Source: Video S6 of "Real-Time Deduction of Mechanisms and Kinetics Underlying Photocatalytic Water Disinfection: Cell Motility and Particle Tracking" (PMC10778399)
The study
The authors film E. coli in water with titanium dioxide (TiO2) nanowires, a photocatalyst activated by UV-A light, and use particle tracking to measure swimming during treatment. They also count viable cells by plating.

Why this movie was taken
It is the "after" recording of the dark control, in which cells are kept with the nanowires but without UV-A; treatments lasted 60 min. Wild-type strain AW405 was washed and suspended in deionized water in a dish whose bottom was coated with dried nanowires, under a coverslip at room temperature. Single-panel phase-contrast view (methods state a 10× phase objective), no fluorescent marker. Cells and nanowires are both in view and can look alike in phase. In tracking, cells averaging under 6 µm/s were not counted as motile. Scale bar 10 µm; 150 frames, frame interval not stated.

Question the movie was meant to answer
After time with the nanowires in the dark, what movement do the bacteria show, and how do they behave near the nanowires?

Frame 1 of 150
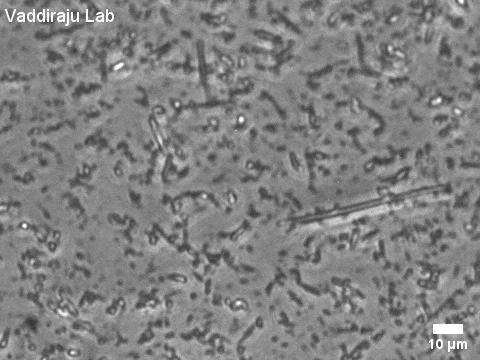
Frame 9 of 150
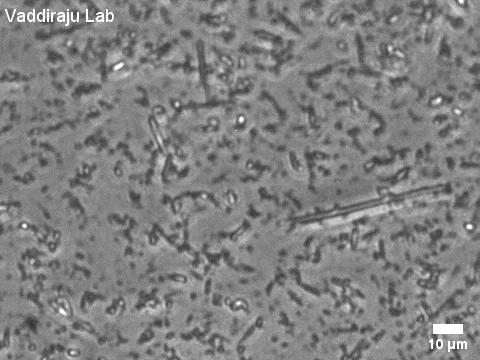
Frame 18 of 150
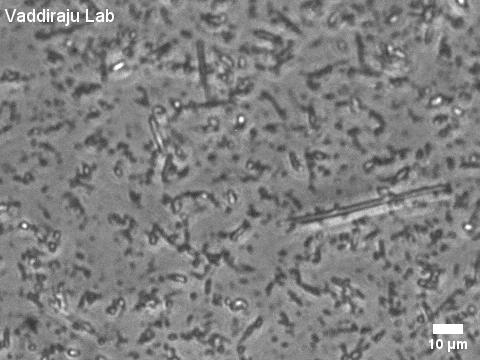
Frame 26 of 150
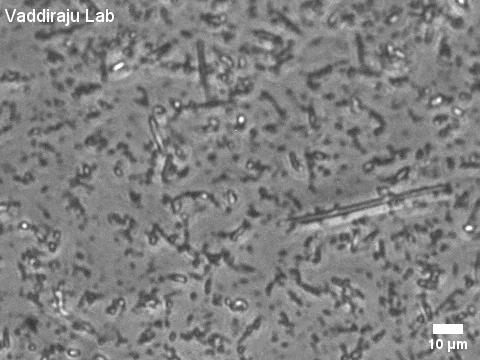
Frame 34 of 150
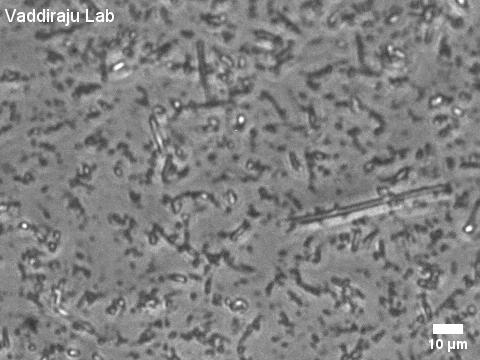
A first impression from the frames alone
Swimmers turn sharply very rarely, as if tumbling were suppressed. Seen in the notes: about twenty swimmers at any time over 150 frames, roughly 3000 cell-frames, yet only three clear sharp bends are described (frames 75, 117, 122), and the circling body never reverses. One swimmer covers about 70 µm with only a gentle arc. Known: wild-type E. coli usually tumbles about once per second. Inference: at 20 to 100 frames per second this sample would contain tens to more than a hundred tumbles. Starvation in deionized water, a lowered proton gradient or closeness to a surface could bias motors toward runs. The bends were not counted systematically, so the rarity is provisional.

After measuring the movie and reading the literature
Swimming bacteria here seldom make sharp turns
Only 41 of 377 tracked swimming E. coli in five clips gave even one sharp-turn signal, equally before the wait and without nanowires, so sharp turns are rare here, but the cause (nearby surface, pure water, or tracking limits) is untested.

The cause cannot be tested here: there is no stated frame rate, no buffer control, no measured distance from the surface and no smooth-swimming reference. What can be tested is whether sharp turns are rare, and where.

E. coli swims in runs broken by tumbles, in free fluid about once a second (established knowledge). In the main movie I tracked 54 swimmers. Leaving out one body that rotates in place, 6 turns of 60 degrees or more occur in 4 of 54 tracks, 2.4 per 1,000 scorable frames (95% 0.4-5.3). By eye two of the six are tracking errors. The reader's rarity is confirmed, though the reader's exact frames were not recovered.

To learn what normal tumbling would look like, I painted artificial run-and-tumble cells into the movies and ran the same pipeline. At an assumed 60 frames per second, one tumble per second gives 8.1 events per 1,000, 0.5 gives 4.7, 0.3 gives 3.4 and none gives 1.9. The method therefore sees tumbling at 1 per second and cannot tell 0.2 from zero.

The rarity is general. S5, S1, S7 and S8 give 2.1-2.8 per 1,000. Pooled over five movies: 57 events in 22,001 frames, 41 of 377 tracks, 2.59 per 1,000 (1.76-3.51). It is present before the wait and without wires, so neither is needed. Speed does not fall between the before and after clips, which speaks against a fading proton gradient. This holds for these five clips, all in deionized water; S2 had no swimmers.

The nearest known result is PMC5082759: the same strain within 20 um of a quiet wall tumbles 0.5 times per second. That accounts for a large part. It does not account for all: 0.5 per second predicts 4.7 per 1,000, above the interval seen, and more if the camera was slower (about 9 at 30 frames per second). My artificial tumbles may be larger than real ones near a wall, or deionized water may lower the rate further. One body rotates 8.25 turns without reversing, a single case that fits rare switching. Heading correlation fits 0.2-0.3 tumbles per second in main and S5, so tumbling is reduced rather than shown absent.

The paper does not discuss tumbling, though Figure 1c plots mostly straight tracks; Figures 2-4 and S1 add nothing on turning. I rate surface swimming 45% as main cause, the medium 25%, measurement 20%. Filming in buffer and in water, at a stated rate and away from surfaces, would decide.

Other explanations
(1) Deionized water or starvation biases motors to run. FOR: all clips are in deionized water without lactate or methionine; the rate lies below the published near-surface rate; one rotating body never reverses (n=1). AGAINST: no build-up over the wait (S7 2.8 to S8 2.7; S5 2.7 to main 2.4; intervals wide), and median speed of long tracks does not fall (S7 0.97 to S8 1.29; S5 0.88 to main 0.95 px/frame), which speaks against a fading proton gradient. An immediate effect remains possible. About 25%. (2) Measurement: small tumbles missed, tracks broken at tumbles, straight tracks selected, clip only seconds long. FOR: with false positives counted in, events were only 0.43-0.83 of true turns; model tumbles are 2D with bulk angles. AGAINST: injected cells share the tracking losses, and 1/s still gives 8.1. About 20% as main cause; it surely contributes. (3) Smooth-swimming stock: not testable, about 8%. (4) Nanowires: S7 and S8 without wires show the same, about 2%.

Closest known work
PMC5082759 (opened by passages) is nearest: AW405 near a quiet surface, 0.5 tumbles/s, mean run 1.94 s. Same: strain, quiet surface, rare tumbles. Differs: motility buffer, known frame rate, 3D distance measured, no wires. What is left as new: only a possible further drop in deionized water. PMC4938119 (opened by passages): mean run 0.95 s in buffer, 3.5 s in polymer; viscosity, not water. PMC12442700 (opened by passages): wild-type tumble bias and surface residence. PMC8062133 (opened by passages): run speed and tumbles of RP437 in buffer, away from walls. PMC6426603 and PMC7298715 (not opened, abstracts only): tumble suppression in swarmers. Three searches found no open paper measuring tumble rate in deionized water; older paywalled work was not reachable.

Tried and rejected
Wobble of swimmers as a clock for frame rate: rejected, because image-wide jitter near 0.23 cycles/frame exists in all three movies tested. That jitter also weakens the diffusion estimate (about 0.006 um2/frame in S7/S8), so 'tens of fps' is rough. First injection run returned nothing. Rotating-body script measured three bodies, then failed on the fourth; the other two changed sign 6 and 3 times but made less than one net turn, so they are not clear rotators. Heading correlation over 60 frames: main 0.69, S5 0.68, S1 0.76, S7 0.82, S8 0.78; injected 60-fps cells 1/s 0.29-0.50, 0.5/s 0.38-0.68, 0.3/s 0.64-0.78, 0.2/s 0.66-0.80, 0/s 0.76-0.89: main and S5 are less straight than S7 and S8, and fit 0.2-0.3/s rather than none. An earlier version of this report took 0.5/s as a fit; more injections went against that.

